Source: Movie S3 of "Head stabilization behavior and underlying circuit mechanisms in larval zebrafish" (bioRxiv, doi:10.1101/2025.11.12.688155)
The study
The authors film larval zebrafish when free or partly held in agarose, tilt them in pitch, and test which muscles and brainstem neurons control the shape of the front part of the body. They use calcium imaging, ablation and optogenetics.

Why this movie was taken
It belongs to the optogenetic tests of the nMLF (nucleus of the medial longitudinal fasciculus), a group of reticulospinal neurons in the midbrain. The fish is a 6-day-old Tg(pitx2:tTA); Tg(TRE:CoChR-GFP) larva; pitx2 is expressed in about 80% of nMLF neurons, and CoChR is a light-activated channel. The head is held in agarose; agarose caudal to the swim bladder was removed. The larva is mounted dorsal side up and filmed from the side, head to the left, in a single greyscale view; no fluorescence is shown. Blue light (470 nm LED) is aimed from above at a 150 × 50 µm rectangle over the nMLF on both sides, for 5 s in these experiments. A printed label gives the blue light state. The movie plays at real speed; there is no clock or scale bar.

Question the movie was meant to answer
Does the posture of the fish change when the nMLF area is illuminated, and if so, how and when?

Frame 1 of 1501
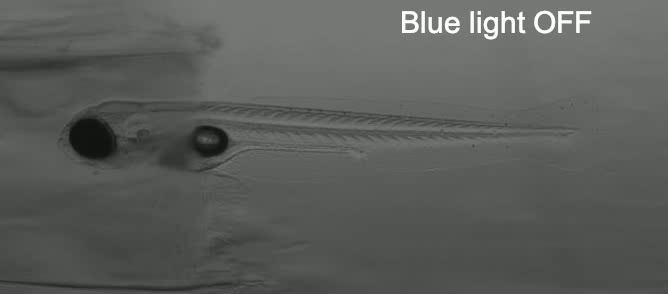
The larva is at rest, and this is the baseline against which nMLF activation will be judged. The nMLF lies in the midbrain, just behind and between the eyes. Its reticulospinal axons are known to run down the medial longitudinal fasciculus into the spinal cord, where they drive motor neurons and interneurons. Those motor circuits control the chevron-shaped myotomes, visible here above and below the notochord as epaxial and hypaxial muscle. Contracting left and right sides alternately makes the tail swim; contracting both sides together, more strongly dorsally than ventrally, should instead arch the body in pitch. In a free fish, such an arch would change the angle between head and trunk, and probably the balance of weight around the buoyant, gas-filled swim bladder.

CoChR lets blue light depolarise pitx2-lineage neurons, so the test asks whether activity here is enough to bend the body. Since agarose holds the head, any dorsoventral bend should appear as movement of the freed trunk and tail; sideways bends are harder to see from this side.

With the light off, the trunk and tail lie nearly straight, sloping slightly down toward the tail tip, with no evident bend. One frame cannot exclude low tonic muscle activity.

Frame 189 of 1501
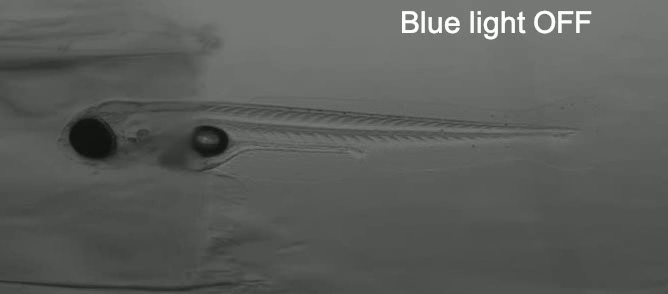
The larva holds its resting posture throughout this interval with the blue light off, so the baseline is now a stable stretch rather than a single frame. The trunk keeps nearly the same line from the swim bladder to the tail tip, with no dorsoventral arch and no swim bout in the sampled frames; the tip's tiny shift is too small to call a posture change. Larvae of this age typically swim in brief bouts separated by pauses, and this one is probably in such a pause, with its reticulospinal drive too weak or too balanced to bend the freed body. Stillness does not mean the nMLF is silent, since steady low-level firing or balanced muscle tone would look the same here. The lack of slow drift matters: a sustained bend that begins with the light would be hard to attribute to sagging or slipping in the agarose.

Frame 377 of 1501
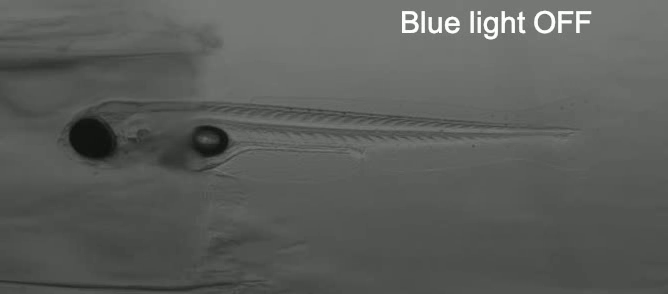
The larva is still holding its resting posture with the blue light off: from swim bladder to tail tip the body axis keeps the same line, and no sampled frame catches a swim bout or a dorsoventral bend. Because the freed trunk and tail could move, this quiet probably reflects low or balanced descending drive to the axial muscles, not mechanical restraint.

The swim bladder also keeps its size and its place beneath the anterior trunk muscle, so neither gas volume nor the front of the body is changing detectably. That narrows the explanations for any later bend: a change locked to the light would point to active muscle contraction more than to slow buoyancy drift. Its latency could help separate nMLF activation from a visual response. In larvae of this age, light-driven activation of spinal motor neurons moved the tail within about 10 ms, whereas swims evoked by seeing the light came about 300 ms after onset (PMC7170653).

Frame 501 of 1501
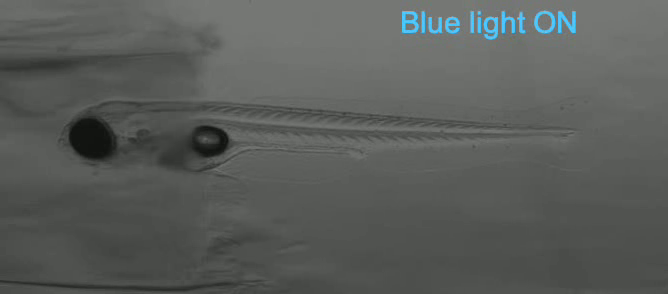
The blue light has only just come on, so CoChR should now be opening and depolarising the pitx2-lineage nMLF neurons, but the larva has not yet clearly changed posture. From swim bladder to tail tip the trunk keeps its resting line to within a fraction of a degree, without a dorsoventral arch or swim bout, and the swim bladder stays in place.

The light has been on for no more than two frames, or about 20 ms if the pulse lasts 5 s, so this is not a failure to respond. In larval zebrafish motor neurons, CoChR and similar channels reach peak current within about 5 ms (PMC7170653), but the reticulospinal neurons must still fire, recruit spinal motor neurons and build enough muscle force to bend the trunk. A visual response would normally need a few hundred milliseconds, so it could not be expected yet. The steady posture up to light onset makes a later bend unlikely to be continuing drift.

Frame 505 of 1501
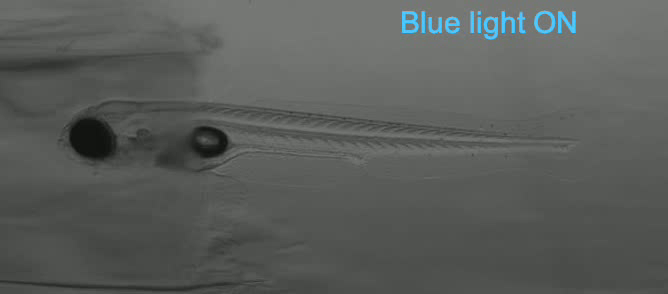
The larva has begun to respond: within four frames of the previous view its trunk and tail swing ventrally by nearly two degrees, far beyond the resting jitter of a few hundredths of a degree. The swim bladder tilts by the same angle as the trunk behind it while the head stays put, and the caudal body stays nearly straight. So the bend lies between the head and the swim bladder and is not spread along the tail. The agarose ends beneath the swim bladder, close behind that pivot, and could still favour a hinge there.

The nMLF neurons are probably recruiting motor neurons on both sides that shorten anterior hypaxial muscle more than epaxial, though loss of epaxial tone would look similar. My first note's example of dorsally biased contraction does not fit this direction. If the pulse lasts 5 s, the bend starts within about 50 ms of light onset. That is much sooner than light-evoked swims in larvae, which take about 300 ms (PMC7170653), so direct activation of the illuminated neurons is the better explanation. The start of a swim bout remains possible; whether the bend is held should help distinguish a bout from a postural change.

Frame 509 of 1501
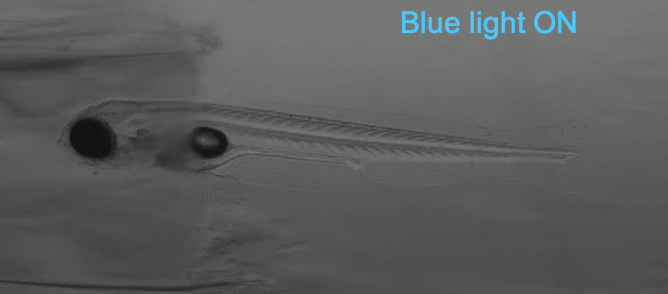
The larva is still bending ventrally, so with the light on the muscle drive is still outpacing resistance from tissue and water. The trunk pitches further down without a visible reversal. From the swim bladder to the caudal myotomes, the body axis tilts by a similar amount all along and keeps nearly the same shape, so it is being carried by a bend just headward of the swim bladder. The viscera in front of the swim bladder have been pushed slightly headward, as expected when the ventral side closes up at this level. The vent also edges headward as it drops, but simple rotation about the hinge would do that.

In roll-tilt studies of larval zebrafish, nMLF neurons drive posterior hypaxial muscles beside the swim bladder (PMC10006170). Activating these muscles on both sides should cancel sideways bending and leave ventral flexion, so they are plausible effectors here, although their contraction is not resolved.

The progressive drop without evident tail undulation weakens the swim-bout explanation. Whether the larva will hold the bend is not yet shown.

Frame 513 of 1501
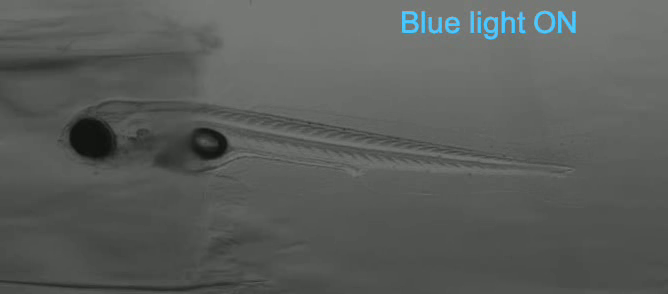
The larva keeps flexing ventrally under the light, so net hypaxial force is still exceeding the elastic resistance of the notochord and stretched epaxial tissue. The tail tip drops further and the vent drops less, while the swim bladder tilts by the same angle as the trunk, now about 5 to 6 degrees, and the eye and head stay put. The hinge therefore lies between head and swim bladder, and everything behind it follows as a nearly straight lever, with no visible travelling wave.

The trunk now turns at roughly two thirds of its initial speed. Slowing would be expected as passive resistance rises to meet a steady muscle pull, or as a brisk first volley of nMLF spikes gives way to steadier firing. Repeated displacement in one direction, rather than back-and-forth beating, fits sustained bilateral drive from the nMLF better than a swim bout. No plateau is visible yet.

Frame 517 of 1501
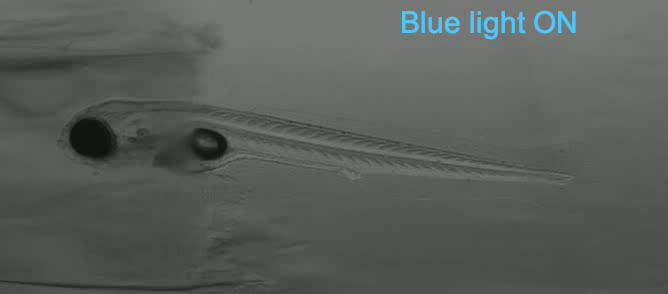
The larva is still flexing ventrally, so hypaxial drive has not yet come into balance with the passive stiffness of the trunk. After its fast start the bend now proceeds at a steady, lower speed. The tail tip drops clearly again, the vent drops less, and the swim bladder tilts on with the trunk to about 7 degrees, while the head and eye stay fixed.

The caudal myotomes keep their chevrons in focus as they are carried down, and the tail is not noticeably foreshortened. Strong one-sided contraction should have swung the tail toward or away from the camera, so the left and right muscles are probably pulling nearly equally, as expected if both sides of the nMLF are activated. A small sideways bend could still go unseen.

In a free larva, the same flexion would presumably turn the head down relative to the trunk, a possible way to adjust pitch without swimming. In the same study's recording of a head-up tilt, a head-held larva flexes ventrally at this same level, so light is probably tapping an output that a pitch reflex also uses.

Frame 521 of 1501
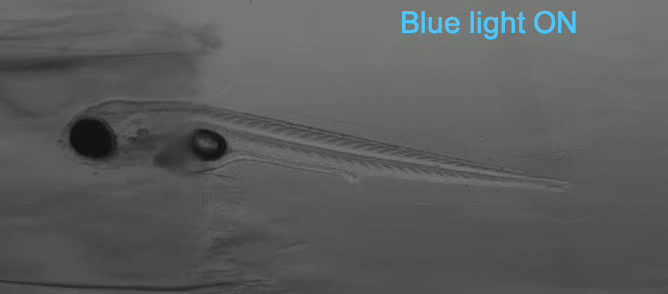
The larva is still flexing ventrally, so net hypaxial drive to the anterior trunk has not yet reached balance with passive stiffness. The tail tip drops again by many times its resting jitter and the vent drops less than half as far. The swim bladder tilts on with the trunk while the head and eye scarcely move. That gradient fits bending between the head and the swim bladder, with the caudal myotomes carried along.

The pace is informative. Larval tail beats usually reverse within tens of milliseconds, whereas this flexion has gone one way for about 20 frames, or 0.2 s if the pulse lasts 5 s, at a nearly even speed over the last dozen. That probably reflects sustained, gradually summing drive. In roll-tilt reflexes the nMLF acts through slow-type posterior hypaxial muscle (PMC10006170), so slow fibres are plausible here, though fibre type cannot be seen. Loss of epaxial tone with passive sagging remains possible.

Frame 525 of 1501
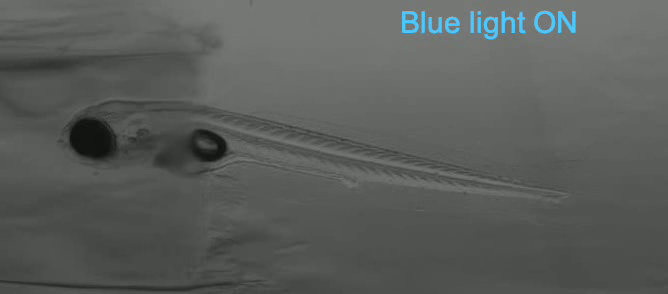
The larva is still deepening its ventral flexion under the light, but more slowly, so the turning force on the anterior trunk is coming closer to balance with passive resistance. The tail tip drops again well beyond its resting jitter and the vent drops roughly half as far, while the eye and head stay still and the swim bladder keeps tilting with the trunk. An angle of nearly 9 degrees beyond rest now separates the level head from the trunk just in front of the swim bladder, and the caudal myotomes keep their nearly straight line.

Active hypaxial shortening now looks more likely than passive sagging. Anaesthetised larvae generally stay straight, which suggests that their notochord and tissues hold the body line with little muscle tone, so losing epaxial tone alone should not produce such a steady bend. That remains inference, since no muscle activity is recorded here.

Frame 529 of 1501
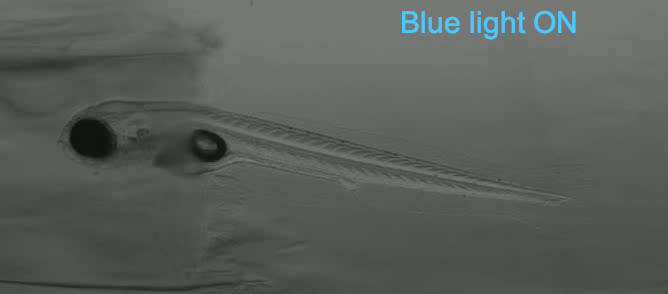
The larva is still bending ventrally under the light, at about a third of its initial speed. The tail tip drops a little further, beyond its resting jitter, and the vent drops less, while the eye and head stay almost fixed. The trunk and swim bladder are now tilted about 10 degrees from rest. The caudal myotomes are again carried down along a nearly straight line, with no reversal or tail beat, so the region between head and swim bladder remains the bending site.

Momentum should contribute very little: a small, light tail in water should stop almost as soon as the net force on it vanishes. Continued movement therefore suggests that hypaxial force is still rising, or that notochord and muscle are slowly yielding to a steady pull. CoChR gives large photocurrents in larval zebrafish neurons (PMC7170653), so prolonged nMLF firing that gradually recruits motor units is plausible, but neither firing nor force is measured here. The bend is approaching a peak that it has not yet reached.

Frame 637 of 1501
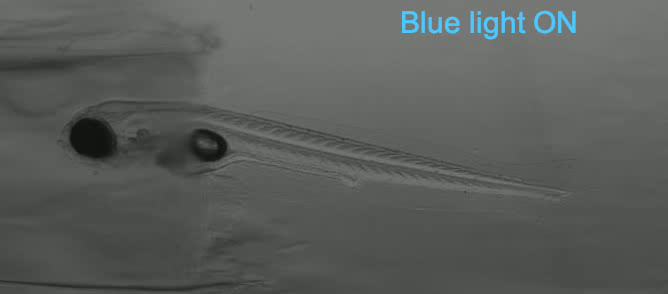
The larva's ventral flexion peaks early in this interval and then slowly eases, although the blue light stays on. The tail tip first drops a little further, then rises gradually to slightly above where it stood at the previous view. The trunk remains clearly bent below its resting line near the swim bladder, while the eye and head stay still and the caudal myotomes keep their straight line. The flexion is therefore largely held, with a partial relaxation and no visible tail beating, which makes a swim bout a poor explanation.

Elastic recoil of the notochord and stretched epaxial tissue is probably lifting the tail as net hypaxial force declines from its peak. Channelrhodopsin currents typically sag under continued light, and nMLF firing could adapt, muscle could fatigue, or epaxial muscle could begin to oppose the bend; the movie cannot separate these. A fading visual reflex could also follow this course. Whether the body straightens when the light ends is the next test.

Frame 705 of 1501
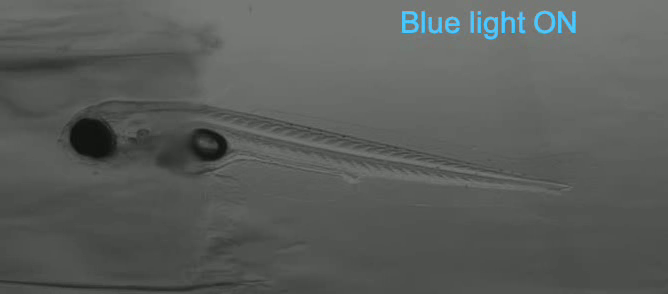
The larva is slowly giving up part of its ventral flexion while the blue light stays on, so net hypaxial drive is probably declining without being switched off. The tail tip rises little by little and the vent rises about half as far, while the swim bladder tilts back with the trunk by about a degree and the eye and head stay put. The caudal myotomes keep their straight line, so the bend is opening at the same anterior hinge that produced it, and the trunk still slopes down from the level head.

This easing is much slower than the initial flexion. Stretched epaxial tissue and the notochord should spring a light tail back quickly if muscle force vanished, so the slow pace probably tracks gradually weakening force, with recoil merely following. CoChR desensitisation usually occurs early in a light pulse; spike adaptation in nMLF neurons, spinal feedback or muscle fatigue could prolong the decline. A visual reflex is too slow to have started the bend, but might modify this later phase.

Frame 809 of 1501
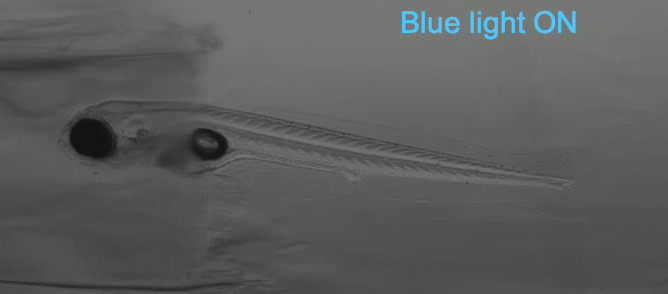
The larva is still giving back its ventral flexion under continued light, so net hypaxial drive probably keeps weakening without ending. The tail tip rises slowly and the vent rises about half as far, while the swim bladder tilts back with the trunk and the eye and head stay put. The trunk still angles down from the level head by about 7 degrees beyond rest, and the caudal myotomes remain straight with no tail beat, so the anterior hinge is opening gradually.

The light has now lasted just over 300 frames. If this is a 5 s pulse, the main flexion up to frame 529 took about 0.3 s, and the easing has already run for about 2.6 s. Slow axial muscle generally resists fatigue, so over a few seconds falling nMLF output or spinal adaptation seems likelier than tiring muscle. The decay alone cannot identify which stage is fading, and a late visual influence could contribute to it.

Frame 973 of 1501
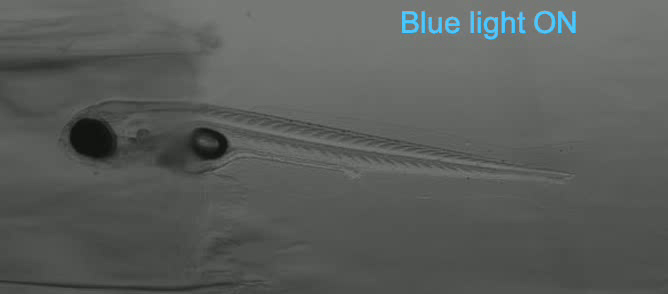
The larva keeps relaxing its ventral flexion in small steps under continued light, so the net hypaxial pull is probably still weakening. The tail tip rises well beyond its resting jitter and the vent rises less, roughly in proportion to their distances from the hinge, and the swim bladder tilts back by the same small angle as the trunk. With the eye and head in place, this fits a bend that is opening in the anterior trunk while the tail is carried as a fairly stiff lever.

The easing is now several times slower than just after the peak, at about half a degree in 100 frames. The drive may be settling toward a lower steady level, as expected if CoChR current and nMLF firing have adapted but not stopped; a plateau is not yet established. The trunk still slopes down from the level head, with about 60% of the peak bend kept, and no sampled frame shows a tail beat. Light-off should show whether this remaining slope needs ongoing drive.

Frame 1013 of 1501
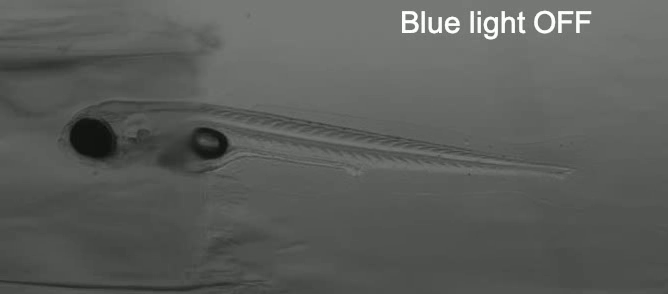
The larva is now releasing the remaining ventral flexion, and the release follows the end of the light, so much of this held bend evidently needed ongoing drive. Until light-off the bend was still easing very slowly, by a small fraction of a degree over this stretch, so it was nearing a lower level without quite settling. The blue light goes off just after frame 1000. The tail has begun to rise by frame 1006 and is clearly higher by frame 1013; the vent rises less, the swim bladder tilts back with the trunk, and the eye and head stay put.

If the pulse lasted 5 s, the light-off delay was about 30 to 60 ms. CoChR closing, the end of nMLF firing and the decay of muscle force could together account for it, with notochord and stretched epaxial tissue supplying recoil. The tail rises without beating, much faster than during the easing under light. Fatigue or slow yielding cannot explain that change of pace, and a visual response to light-off would probably come later. Full recovery is not yet shown.

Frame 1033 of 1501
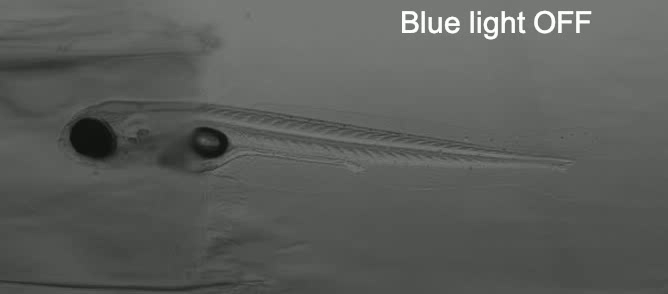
The larva keeps straightening after the light ends, and the release slows as it goes, so the last of the hypaxial pull is probably fading instead of stopping abruptly. The tail tip rises steeply until about frame 1020, then in ever smaller steps; the vent rises less, the swim bladder tilts back with the trunk, and the eye and head stay put. The caudal myotomes keep their straight line, so the bend opens at the same anterior hinge that made it.

If the pulse lasted 5 s, these 20 frames last about 0.2 s and begin about 0.1 s after light-off. In larval zebrafish motor neurons, CoChR current decays with a time constant of about 12 to 20 ms (PMC7170653), so if nMLF neurons are similar the channel is mostly closed by now. Firing or spinal activity that outlasts the current, relaxing muscle, and viscous yielding of the notochord and stretched epaxial tissue are better candidates for the taper. The tail neither overshoots nor beats, so the larva gives no sign of an epaxial rebound or swim bout. The trunk still slopes down, and its return to the resting line is not yet established.

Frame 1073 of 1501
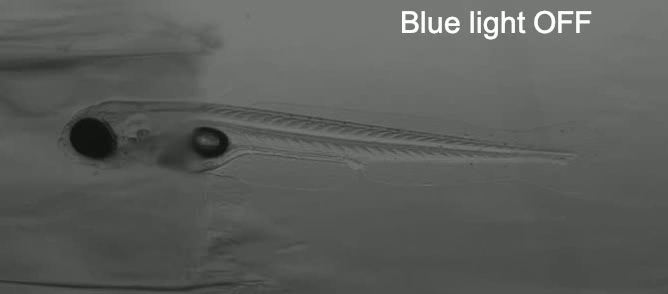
The larva is still straightening after light-off, but more slowly: the tail tip keeps rising in small steps, and the trunk regains about one more degree over this stretch. The vent rises less, the swim bladder tilts back with the trunk, the eye and head stay put, and the caudal myotomes remain straight, so the anterior trunk is still the part unbending.

If the pulse lasted 5 s, this stretch falls about 0.3 to 0.7 s after light-off. That is late for CoChR closing or twitch relaxation alone, so I would now give more weight to viscous recovery of the notochord and stretched epaxial tissue, or to nMLF or spinal activity that outlasts the channel current. Posture cannot tell these apart. With no tail beat or dorsal overshoot, the larva shows no active counter-movement. The rise is still several times the resting jitter and shows no levelling, so the larva has not reached a new balance; about a third of the peak bend remains.

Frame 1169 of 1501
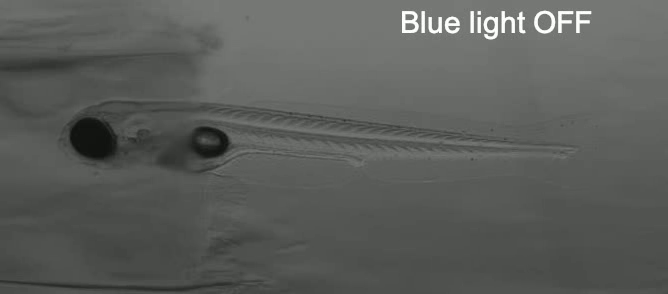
The larva is still straightening well after light-off, in a smooth and steadily slowing recovery. The tail tip rises clearly beyond its resting jitter throughout the interval, faster at first than later; the vent rises roughly half as far. The swim bladder tilts back with the trunk, the eye and head stay in place and the caudal myotomes stay straight, so the anterior trunk is still the part unbending.

If the pulse lasted 5 s, this stretch falls about 0.7 to 1.7 s after light-off, too late for CoChR closing alone to set the pace. Viscous recovery of the notochord and stretched epaxial tissue probably contributes, as could slowly fading nMLF or spinal activity, or a gradual return of epaxial tone. The tail shows no beat or reversal, so a corrective swim bout did not restore posture. About a quarter of the peak bend remains, so the trunk slopes slightly more than at rest and recovery is not complete.

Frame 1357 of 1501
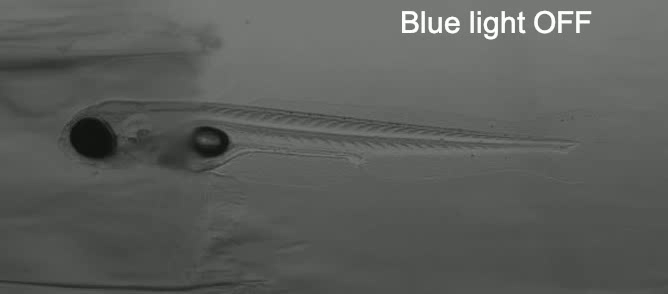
The larva keeps straightening very slowly, with the light long off, continuing the same decelerating recovery. The tail tip rises by a small but directional amount and the vent rises roughly half as far, the swim bladder tilts back slightly with the trunk, and the eye and head stay put. The caudal myotomes still form a straight line, so the remaining change again lies in the anterior trunk, which still keeps nearly two degrees of bend.

If the pulse lasted 5 s, this covers about 1.7 to 3.6 s after light-off, when CoChR should be closed. Slow viscoelastic recovery of the notochord and trunk tissues is a likely contributor. Postural circuits could also be restoring epaxial tone or withdrawing the last hypaxial tone, and slight creep of the agarose support cannot be excluded. No sampled frame shows a tail beat, so the larva appears to be settling without a corrective swim. Such a slow tail end says little about what caused the bend.

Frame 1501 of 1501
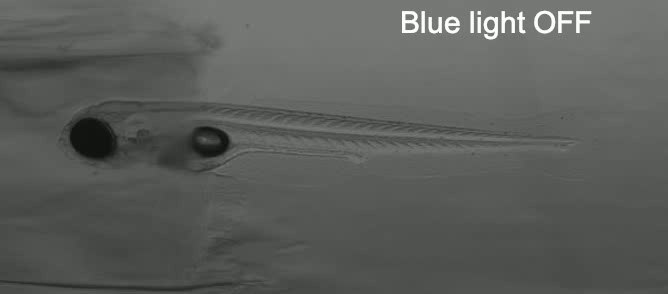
The larva has all but settled, though it is still creeping back: over this stretch the trunk regains about 0.4 degrees, small but well above the resting jitter, while the eye and head stay put. Without a tail beat or dorsal overshoot, axial drive has probably returned to a low or balanced state, with the notochord and trunk tissues holding the nearly straight line. About 1.4 degrees of ventral bend, a seventh of the peak, remains, so the larva has not quite regained its starting posture.

Over the whole trial, light over the nMLF was followed by ventral flexion of the anterior trunk, which partly eased, persisted while the light lasted, and largely released after it ended. The onset, within about 50 ms if the pulse lasted 5 s, is much faster than light-evoked swimming and fits bilateral nMLF drive to hypaxial muscle, perhaps the posterior hypaxial muscles. Because pitx2 also labels some brain cells outside the nMLF (PMC10006170), CoChR-negative controls and nMLF ablation are still needed to assign the cause.

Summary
The nMLF sends reticulospinal axons to the spinal cord, where descending drive can set axial muscle tone. With its head held and the light off, the larva kept a nearly straight, slightly sloping trunk through the baseline, without a swim bout. If the pulse lasted 5 s, the movie runs at about 100 frames per second, and baseline lasted nearly 5 s. Blue light came on by frame 501. Ventral flexion was visible by frame 505, within about 50 ms, and deepened, fast at first and then more slowly, to a peak of about 10 degrees near frames 541 to 550, 0.4 to 0.5 s after onset. The bend lay between the head and the swim bladder: the swim bladder tilted by the same angle as the trunk, and the nearly straight tail was carried down behind it. The larva then eased to about 60% of the peak under continued light, ever more slowly but without a true plateau. Light went off just after frame 1000, and release began by frame 1006, fast at first, then slow over several seconds. At frame 1501 about a seventh of the peak bend remains, so recovery is nearly complete, not full. Bilateral hypaxial contraction probably made the bend, with elastic tissue helping to reverse it.

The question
Yes: the larva's posture changes during illumination, and the movie answers this clearly for one fish and one trial. The trunk is nearly straight at frame 1, bends ventrally by frames 505 to 509, and is strongly flexed at frame 529. It partly relaxes by frame 973, releases after light-off (frame 1013), and is almost straight at frame 1501. The bend starts within about 50 ms of light onset and begins to release about 30 to 60 ms after light-off, so much of its held part depends on the light. The cause is answered only partly. The short latency fits direct activation of the illuminated neurons; swims evoked by seeing blue light take about 300 ms in larvae (PMC7170653), so vision is an unlikely trigger. Other pitx2-lineage cells could contribute. CoChR-negative siblings, off-target illumination and nMLF ablation would be needed.

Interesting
1. The larva lost about 40% of its flexion under constant light, while the decline kept slowing. The change is clear, its cause uncertain: CoChR desensitisation, firing adaptation or postural feedback. Recording nMLF and motor neuron voltage during the pulse, with and without spinal sensory neurons, could separate these.

2. Straightening was quick, then very slow, with a fast phase of about 0.3 s and a slow one of about 3 s, and left an offset of about 1.4 degrees. CoChR closes in 12 to 20 ms in larval motor neurons (PMC7170653), too fast to set either phase if nMLF neurons are similar. Viscous trunk tissue, lingering neural activity or creep of the mount could explain it. I am confident of the slow phase but not its source. Bending a paralysed larva passively and letting it recoil would measure the tissue's share; repeated trials would test the offset.

3. The swim bladder tilted with the trunk, and no sampled frame shows a tail beat, although nMLF neurons are also linked to swimming. In the same study's recording of a head-up tilt, a head-held larva flexes ventrally at this same level. The larva may be able to use a postural output separately from swimming, with posterior hypaxial muscle, the nMLF's target in roll-tilt reflexes (PMC10006170), as a likely effector. My confidence is moderate, since the agarose edge lies close to this hinge. Moving that edge, imaging muscle calcium and grading the light would test it.

